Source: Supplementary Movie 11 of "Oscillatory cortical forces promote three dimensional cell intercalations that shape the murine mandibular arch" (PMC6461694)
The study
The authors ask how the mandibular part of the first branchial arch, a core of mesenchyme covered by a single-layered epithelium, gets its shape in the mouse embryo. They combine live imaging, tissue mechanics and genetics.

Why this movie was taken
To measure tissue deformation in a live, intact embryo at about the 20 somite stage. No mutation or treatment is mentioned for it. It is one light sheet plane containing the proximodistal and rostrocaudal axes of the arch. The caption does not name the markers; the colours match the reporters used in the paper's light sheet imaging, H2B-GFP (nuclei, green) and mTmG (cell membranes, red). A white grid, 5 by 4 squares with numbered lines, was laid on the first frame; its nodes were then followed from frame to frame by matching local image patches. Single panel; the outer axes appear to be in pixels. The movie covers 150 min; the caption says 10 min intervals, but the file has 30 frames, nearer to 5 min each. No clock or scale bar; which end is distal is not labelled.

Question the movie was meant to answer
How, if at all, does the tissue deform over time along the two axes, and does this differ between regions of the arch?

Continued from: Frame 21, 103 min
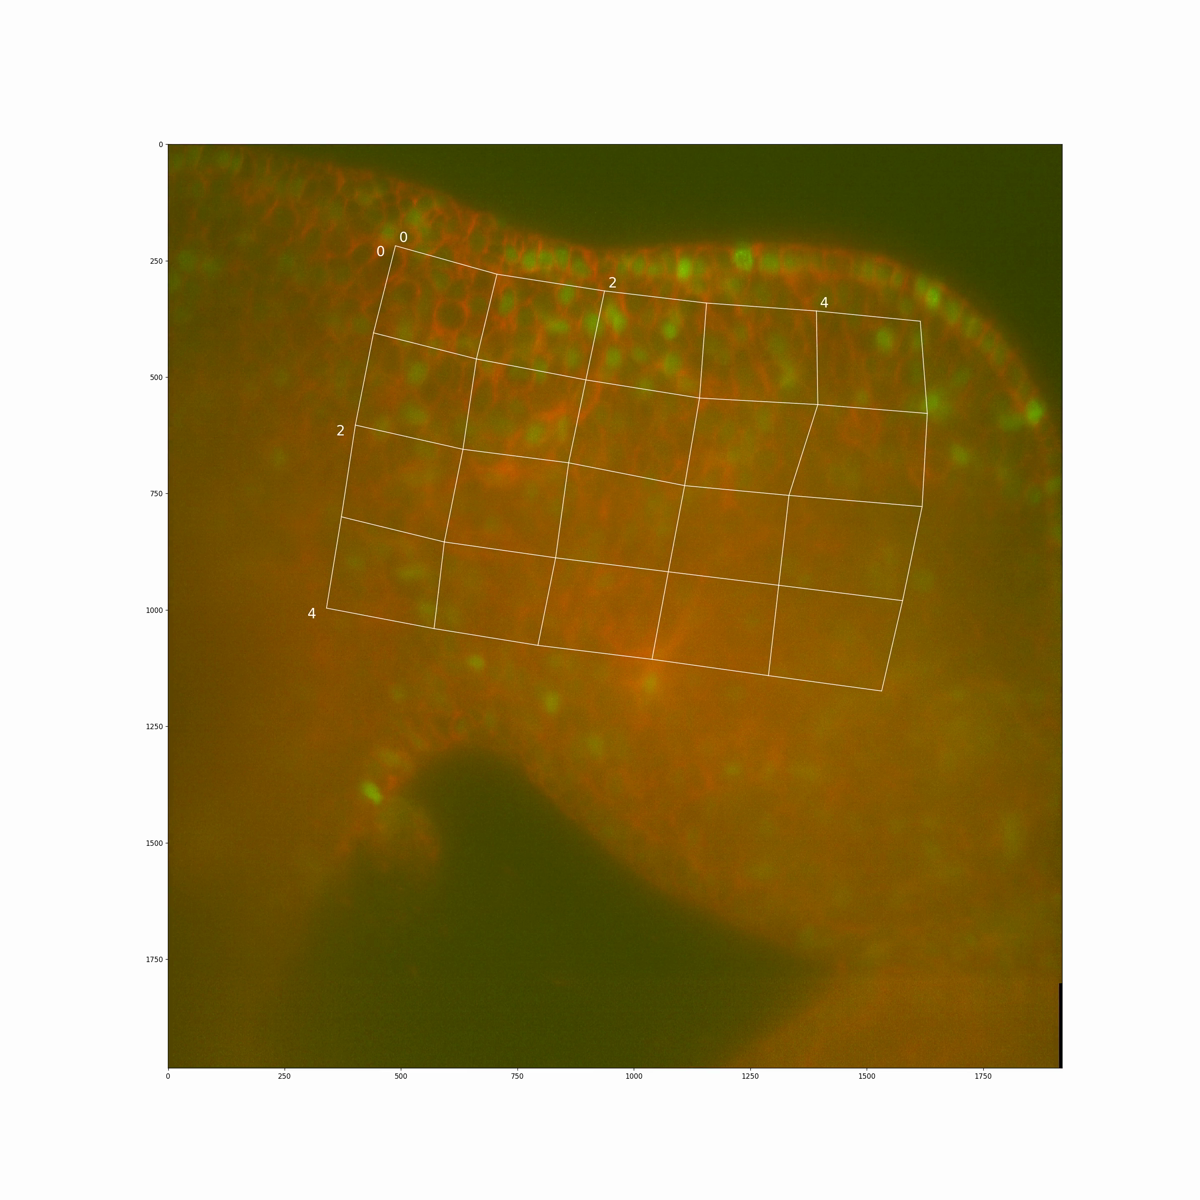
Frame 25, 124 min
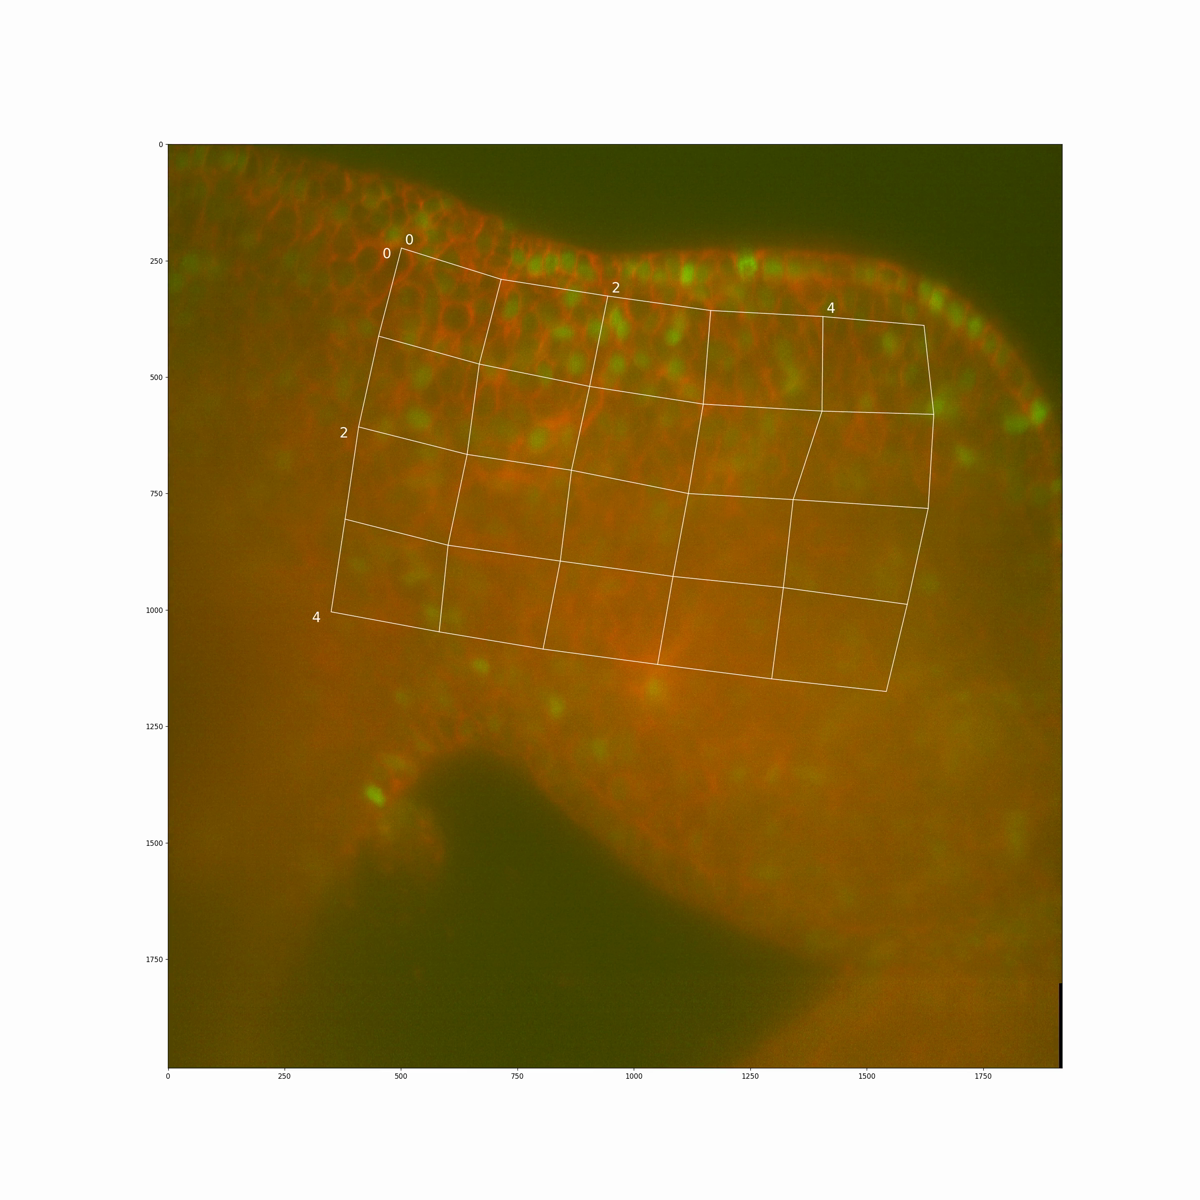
The middle of the arch keeps narrowing, but the shortening at its surface has nearly stopped. Epithelial nuclei over the middle and the superficial grid nodes below them sink steadily toward the core, more than the proximal end and somewhat more than the distal end. The sinking fades toward the deep line, so the central columns narrow rostrocaudally by another 0.5–0.7%, to nearly 4% in total. The superficial and deep proximodistal sides change by 0.3% or less, and so does the epithelial row, but the three interior lines lengthen by 0.2–0.6%. Each step is near tracking error, yet both trends continue from the previous interval, so slight elongation of the interior now accompanies the thinning.

Distal epithelial nuclei nearest the grid now advance almost as far as the mesenchyme; those further round the tip still travel roughly half as far. Their earlier lag was too large to be tilt and is now weakening. Membranes remain sharp near the surface while new detail appears, so tissue is probably still shifting through the optical plane, which could mimic some of the deformation.

The mesenchymal nuclei that stay in view keep their neighbours. The large epithelial nucleus is ring-like again and undivided about 50 minutes after first looking so, making an ordinary mitosis less likely.

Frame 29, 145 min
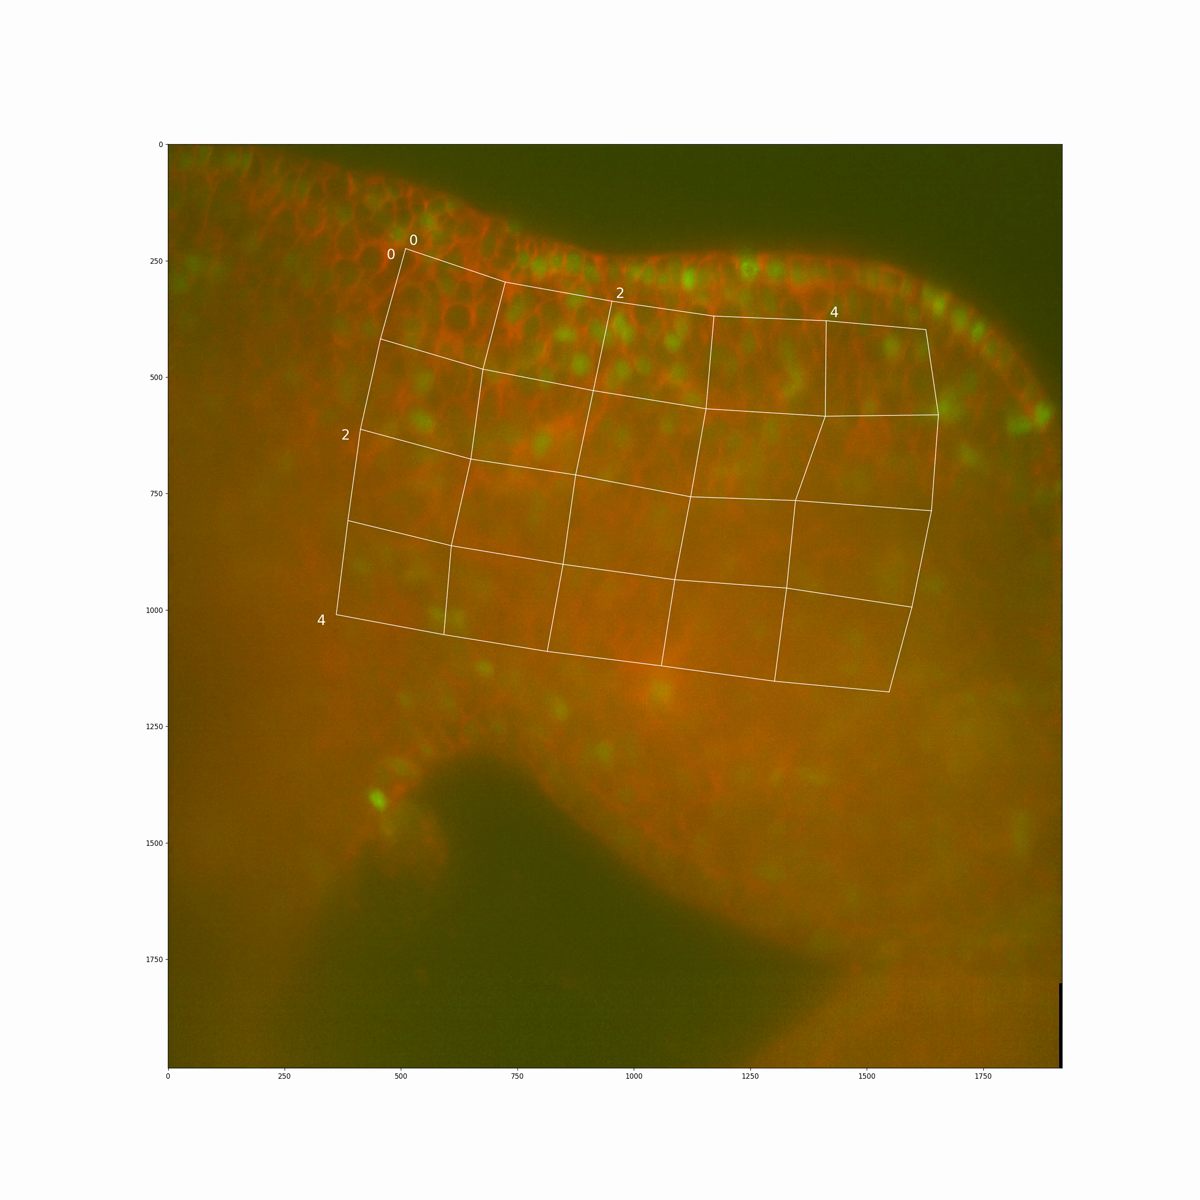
The middle and distal parts of the arch end this interval still narrowing slightly as shared distal motion dies away. Superficial tissue over the middle and distal grid sinks toward the core, while the proximal corner hardly moves that way. Epithelial nuclei share the sinking, so it is not only node error. Deeper nodes sink less, and the two central columns thin rostrocaudally by about 1%. The distal side shortens by slightly less, while the proximal side lengthens similarly. The superficial and deep proximodistal sides each shorten by about 0.3–0.5%, but the three interior lines lengthen by 0.3–0.6%, so the interior elongates weakly.

By 145 min the arch has mainly translated, with a net tilt of only about 1.4°. Within it, the subepithelial side is about 5% shorter relative to the deep side than at the start, the epithelial row about 11% shorter, the central columns 4–5% narrower, and the interior lines 1–3% longer. That fits a narrowing middle with a compressed surface and a slightly elongating interior, though mistracked nodes and out-of-plane motion could contribute. The mesenchymal nuclei that stay in view keep their neighbours, so cell rearrangement is neither seen nor excluded. The epithelial nucleus still looks ring-like and undivided, so a focus effect, or an interphase nucleus with a dark nucleolus, is likelier than mitosis.

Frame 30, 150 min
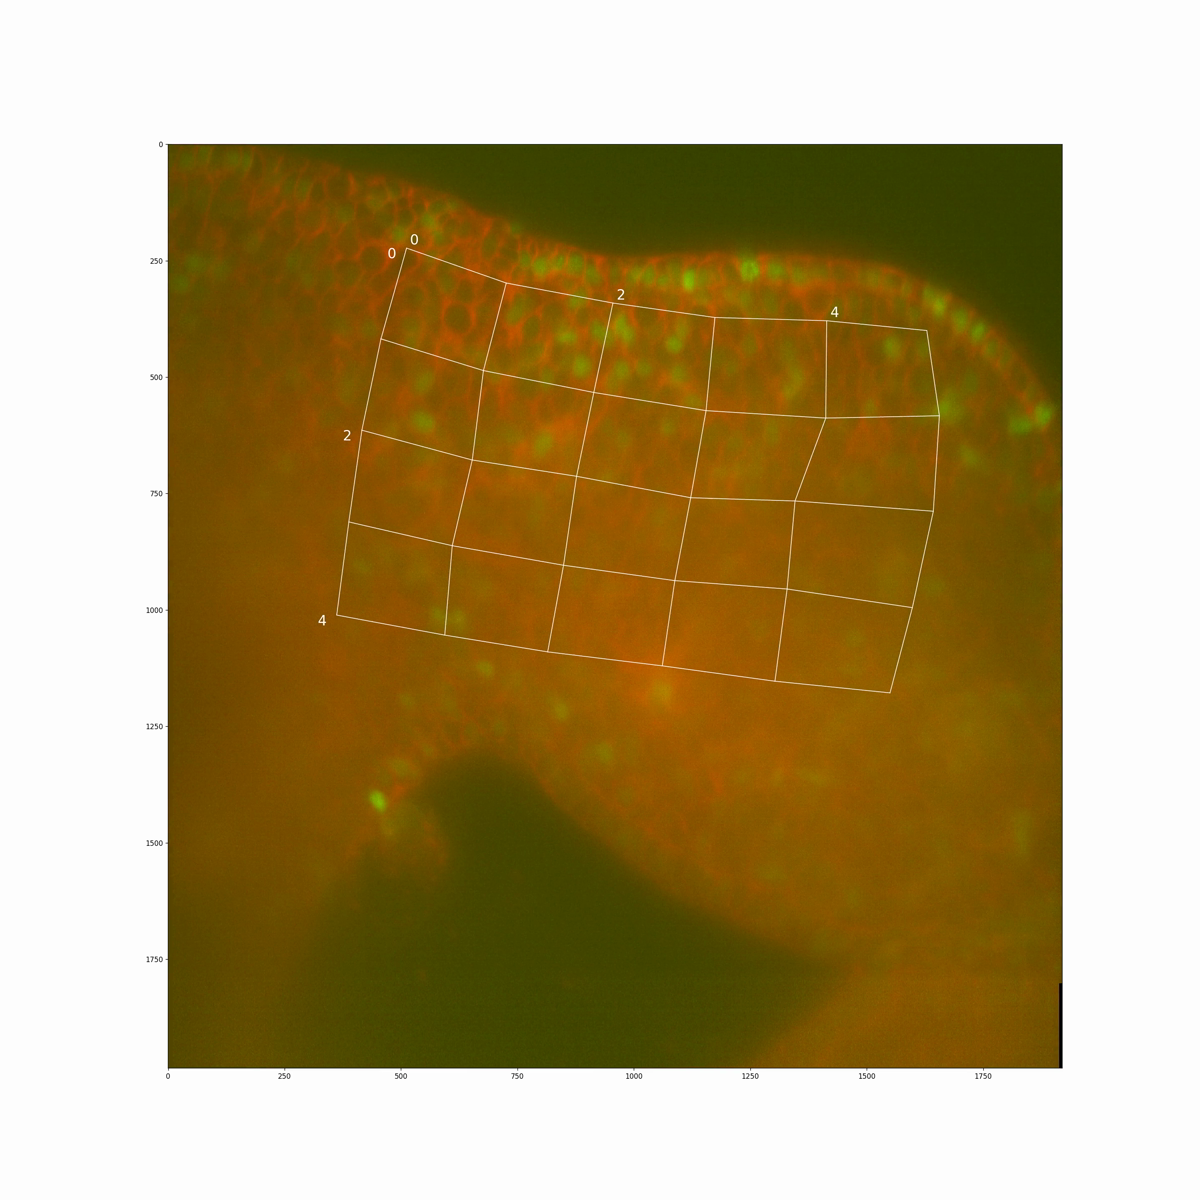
The arch barely changes in these last 5 minutes. Its slow motion continues: superficial mesenchyme over the middle sinks slightly more than at the ends, and the epithelial nuclei above sink by about as little. This matches the narrowing already seen, but one step this small is close to tracking error. The mesenchymal nuclei that stay in view keep their neighbours, and the bright epithelial nucleus remains undivided.

By the end, the arch has mainly translated, with a slight tilt, a middle 4–5% narrower rostrocaudally, a subepithelial side about 5% shorter relative to the deep one, and interior lines up to 3% longer. No mechanism is resolved. Oriented division, cell rearrangement and resistance from the epithelium all remain possible, and 150 minutes may be too short for their effects to build up fully.

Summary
The mandibular arch is mesenchyme enclosed by one epithelial layer. It can change shape only if its cells grow, divide or rearrange directionally, or if forces strain it unevenly. Over 150 min the arch shifted in the presumed distal direction by about three to four nuclear diameters, three quarters of it before 83 min and steadily slowing. The lining of the cleft and the tissue across it shifted too, so much of this was probably drift or settling of the embryo rather than arch growth. The net tilt was only about 1.4°.

Regional strains built up beneath this motion. The subepithelial layer shortened proximodistally by about 6%, mostly by 83 min, and the row of epithelial nuclei above it by about 11%, nearly all by 103 min. The middle of the arch narrowed rostrocaudally by about 1.5% at 41 min, 2.6% at 83 min and 4–5% at 150 min, as its outer margin dipped into a shallow waist. The interior proximodistal lines lengthened by 1–3%, mainly distally. Mesenchymal nuclei that stayed in the optical plane kept their neighbours, so no cellular mechanism was resolved.

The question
The movie answers partly. Comparing 0 with 150 min, the central columns narrow rostrocaudally by 4–5%, the distal edge by 1–2%, and the proximal edge hardly at all. Proximodistally, the superficial line shortens by 6%, the deepest changes by less than 1%, and the three interior lines lengthen by 0.5–3%, with their distal parts gaining about 4–8%. Deformation is therefore regional: the middle narrows while the distal interior elongates. It builds gradually rather than in one event. Nuclei followed independently of the grid agree: superficial-to-deep pairs across the middle approach by about 5–7%, a proximal pair by only 1%, and proximal-to-distal interior pairs separate by 1–2.5%. One distal pair approaches by 4%, more than the grid's distal edge. Blurred deep tissue, one outlying distal node and out-of-plane motion limit certainty. The grid began as rectangles about 1.2 times longer proximodistally, so their elongated form is not itself strain.

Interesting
Distal epithelial nuclei travel only about half as far as the mesenchyme beneath them, with most of that lag before 83 min, while proximal epithelial nuclei travel slightly farther than theirs. The epithelium therefore seems to shorten more than the tissue it covers, and may slide over or restrain it. Tilt is too small to explain this, but epithelial nuclei near the tip brighten and fade as they cross the plane, so a curved surface moving through it could contribute. Confidence is moderate. Three-dimensional tracking of both layers, then laser cuts in the epithelium, would test this.

One epithelial nucleus over the middle brightens, looks ring-like at 72–78 min, is round and filled at 83 min, then is mottled or ring-like without dividing by 150 min. It could be a stalled or slow mitosis, or an interphase nucleus, perhaps with a dark nucleolus, shifting through focus. Confidence in mitosis is low. Full z-stacks every minute, with phospho-histone H3 staining, would decide.

A nucleus in the tissue lining the cleft on the opposite side grows nearly twice as bright above its surroundings and changes from elongated to rounder and compact by 150 min. It may have condensed chromatin, from early cell death or mitosis, or be a strongly expressing nucleus moving into focus. Confidence is low. Cleaved caspase-3 and phospho-histone H3 staining would separate these, and repeated embryos would show whether the site is consistent.

